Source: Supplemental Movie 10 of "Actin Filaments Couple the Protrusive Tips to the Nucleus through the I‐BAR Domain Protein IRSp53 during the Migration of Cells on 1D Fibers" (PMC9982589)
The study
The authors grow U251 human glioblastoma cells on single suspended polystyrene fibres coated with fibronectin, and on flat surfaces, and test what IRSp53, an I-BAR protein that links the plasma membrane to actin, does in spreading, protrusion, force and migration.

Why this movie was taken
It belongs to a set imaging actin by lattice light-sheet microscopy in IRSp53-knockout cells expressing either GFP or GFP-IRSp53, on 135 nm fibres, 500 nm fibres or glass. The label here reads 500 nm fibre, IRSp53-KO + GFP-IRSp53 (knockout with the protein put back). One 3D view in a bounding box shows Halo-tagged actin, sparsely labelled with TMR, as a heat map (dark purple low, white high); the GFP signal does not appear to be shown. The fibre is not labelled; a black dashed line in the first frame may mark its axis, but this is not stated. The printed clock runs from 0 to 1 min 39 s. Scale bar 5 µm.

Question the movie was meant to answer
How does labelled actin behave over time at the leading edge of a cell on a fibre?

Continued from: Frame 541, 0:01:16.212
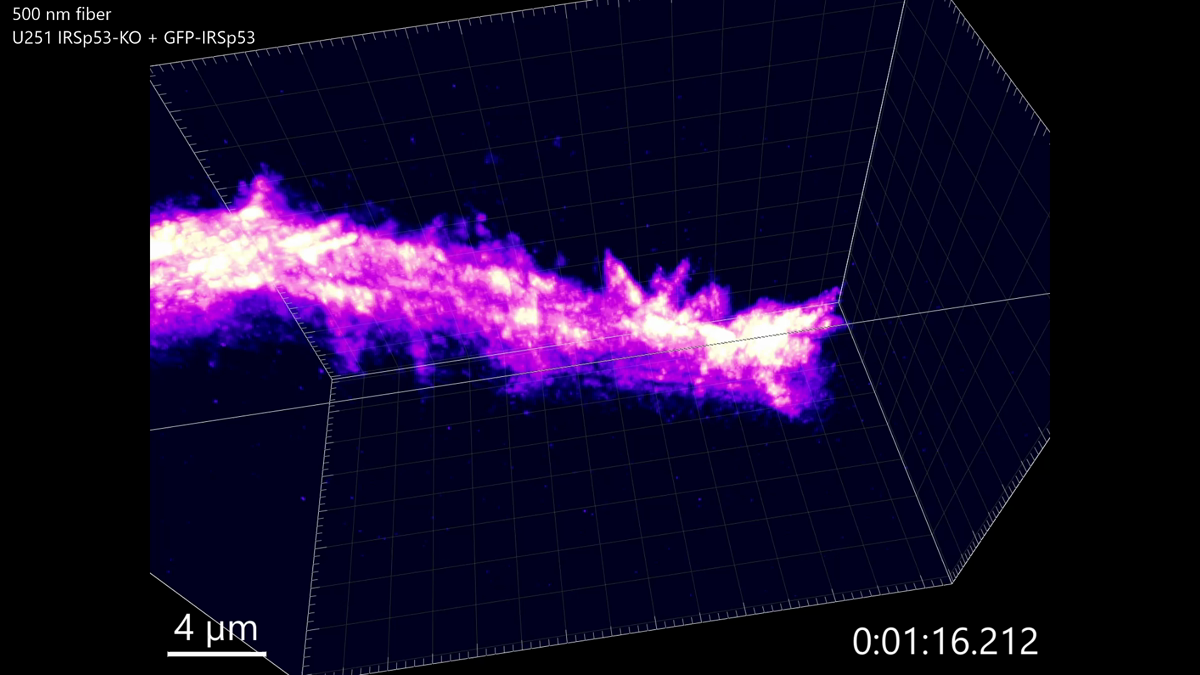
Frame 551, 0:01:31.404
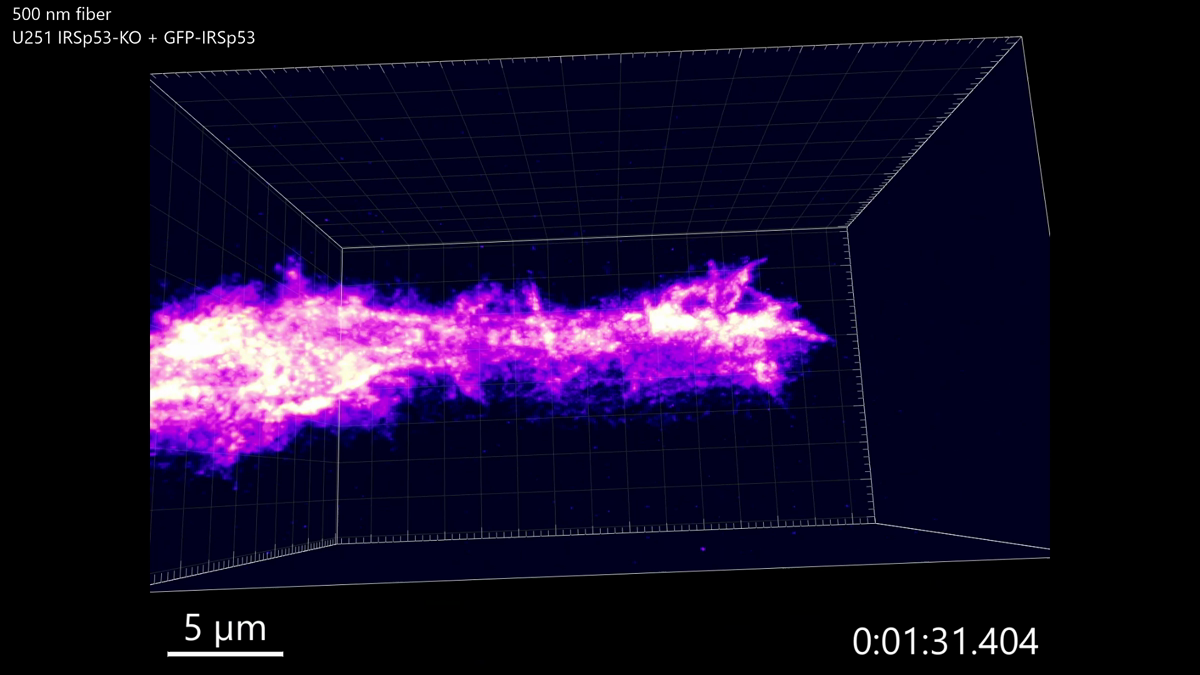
The cell folds the web at the side protrusion's root into an arched ruffle, while the thinned filopodium itself lies forward across the front. At 76 s only short spikes stand on this flank; by 84 s an actin-rich arch rises beside the root and encloses an actin-poor gap. Its top falls at the same place in three dimensions as the root ruffle seen from the side, so this arch is the folded web, not the filopodium meeting the front finger. The filopodium is then seen nearly along its length, over the bright front, and hardly stands out. By 91 s the gap has partly closed, and the filopodium's thin tip, about 3–4 µm from the root in projection though really 8–9 µm away, points obliquely forward.

The front's dense wedge becomes patchier as the front finger is lost, consistent with loss or spreading of bundled actin without clear advance. The slim tip that remains in this view is the oblique bundle.

Farther back, the rear spike persists but narrows and dims. The cell's wider rear now shows two dense actin bands around a weaker, granular region. Rotation probably exposes these bands, suggesting cortical bundles along opposite sides rather than newly assembled actin.

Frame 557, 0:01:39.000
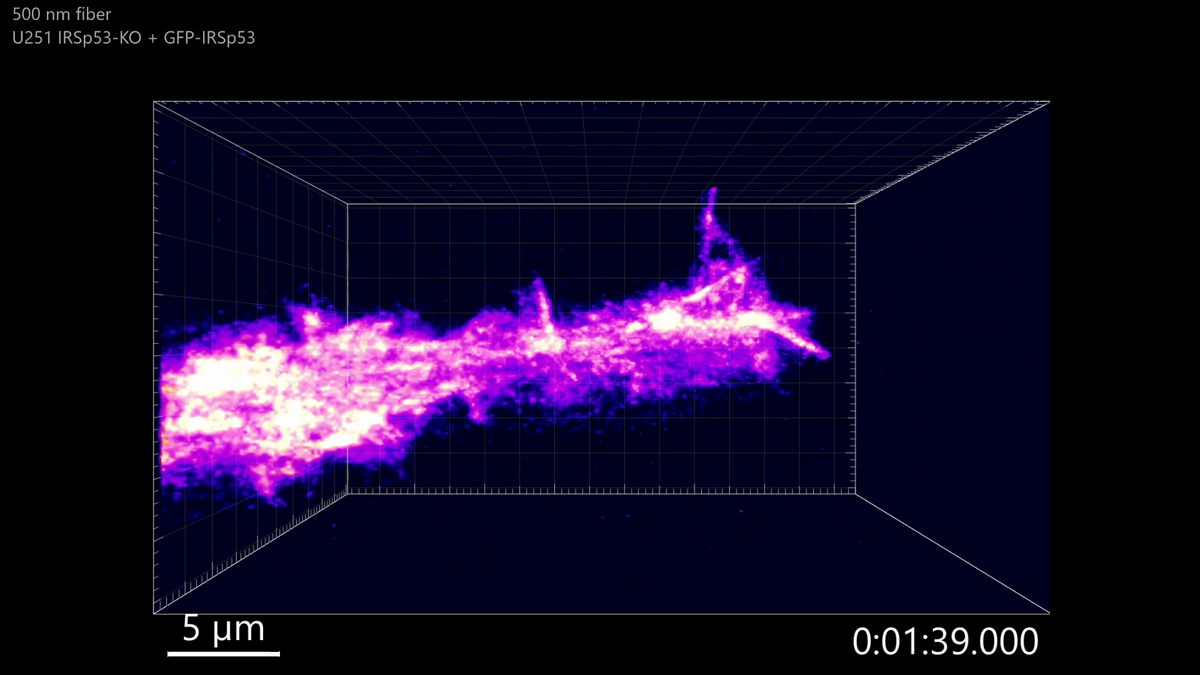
The cell ends the movie with its side filopodium raised and still tied to the front, which shows no clear net advance. The clock jumps 7.6 s from 91 to 99 s while the view turns, but the side views at 95 and 98 s show the same rise, so a swing of roughly 20–30° toward upright is the cell's own. The thin tip now stands about 3 µm above a web. Two strands meet partway up and enclose an actin-poor gap, and their meeting point is the same in views from different angles, so they touch. The forward strand lands on the web behind the withdrawn front finger, fitting the drawn-out remnant of that finger.

The straight, dense bundle about 3 µm long that now forms the leading tip is the oblique bundle, which has outlasted the front finger. The mid-cell spike looks longer and brighter, though it could have been foreshortened before. Two dense actin bands persist at the rear, which strengthens the reading of cortical bundles along opposite sides. What IRSp53 contributes still needs the knockout comparison.

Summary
This glioblastoma cell keeps an actin-rich front on what is probably the fibre by reinforcing and remodelling protrusions rather than advancing. In general, branched networks support sheets, bundles stiffen filopodia, and IRSp53 can link both to membrane. In matching views at 0 and 99 s, the outermost tip differs by only about 0.6 µm, although it is now a different structure: the oblique bundle remains where the front finger has been lost.

The largest side protrusion is a ribbed sheet at 8–15 s. It narrows to strands by 23–30 s, then, via a frayed stalk near 40 s, becomes a dense rod by 52–63 s. Placed in three dimensions from the repeated views, it stands upright until about 54 s, swings down about 70° to one side by 62–66 s, crosses over the front to the other side by 74 s, and rises again near 98 s as a thin filopodium. This is about half a turn, not a full circle. Meanwhile, dense actin at the front roughly doubles by 36 s, holds until 73 s, then falls below half as the front finger, which thins at 67–78 s, is withdrawn by 86 s. Replayed stretches and turning views limit finer tracking.

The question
The movie answers it partly. Labelled actin at this front repeatedly concentrates into bundles and loses its looser margins, with little net advance. The side protrusion shows this best: sheet at 9.747 s, rod at about 52–69 s, thin filopodium by 96–99 s. The late loss of dense actin is local, since the cell's rear is about as bright at 99 s as at 0 s. Persistence of bundles does not reveal monomer turnover. Steady rearward flow is not demonstrated: one flank rib barely moved before fading, and most structures change shape or angle too much to track. A companion knockout cell with GFP alone on a 500 nm fibre (Supplemental Movie 9) has a smoother, tapering front and no long swinging rod in the frames sampled, but one cell each cannot show what IRSp53 does.

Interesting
1. The side protrusion swings freely on its root, its tip covering about 12 µm in 3.5 s, too fast for polymerisation. It resembles the lateral "twines" of cells on suspended fibres, which arise from ruffles and swing until they reach a neighbouring fibre (PMC7374753). Filopodia can also rotate by twisting their actin core, dependent on myosins V and X, but at under about 1° per second (PMC8960877). I am confident of the swing, not of its cause. Fixed-view three-dimensional tracking with myosin V or X depleted, and separately with myosin II inhibited, would test it.

2. The protrusion alternates between ribbed sheet and strand before becoming a rod. Ribs may zipper through crosslinkers, the sheet may fold, or a flat ribbon may twist. Compaction is fairly likely; the mechanism is uncertain. Imaging membrane and fascin together, then depleting fascin, would separate these.

3. A dim, rounded lobe stays near the leading tip, looking almost separate at 9.747 s and beside the front at 15.520 s. It could be an actin-poor leading margin, a bleb, or a vesicle on the fibre. Its presence is clear, its identity is not. Membrane and fibre labels, plus photobleaching to test continuity, would help.

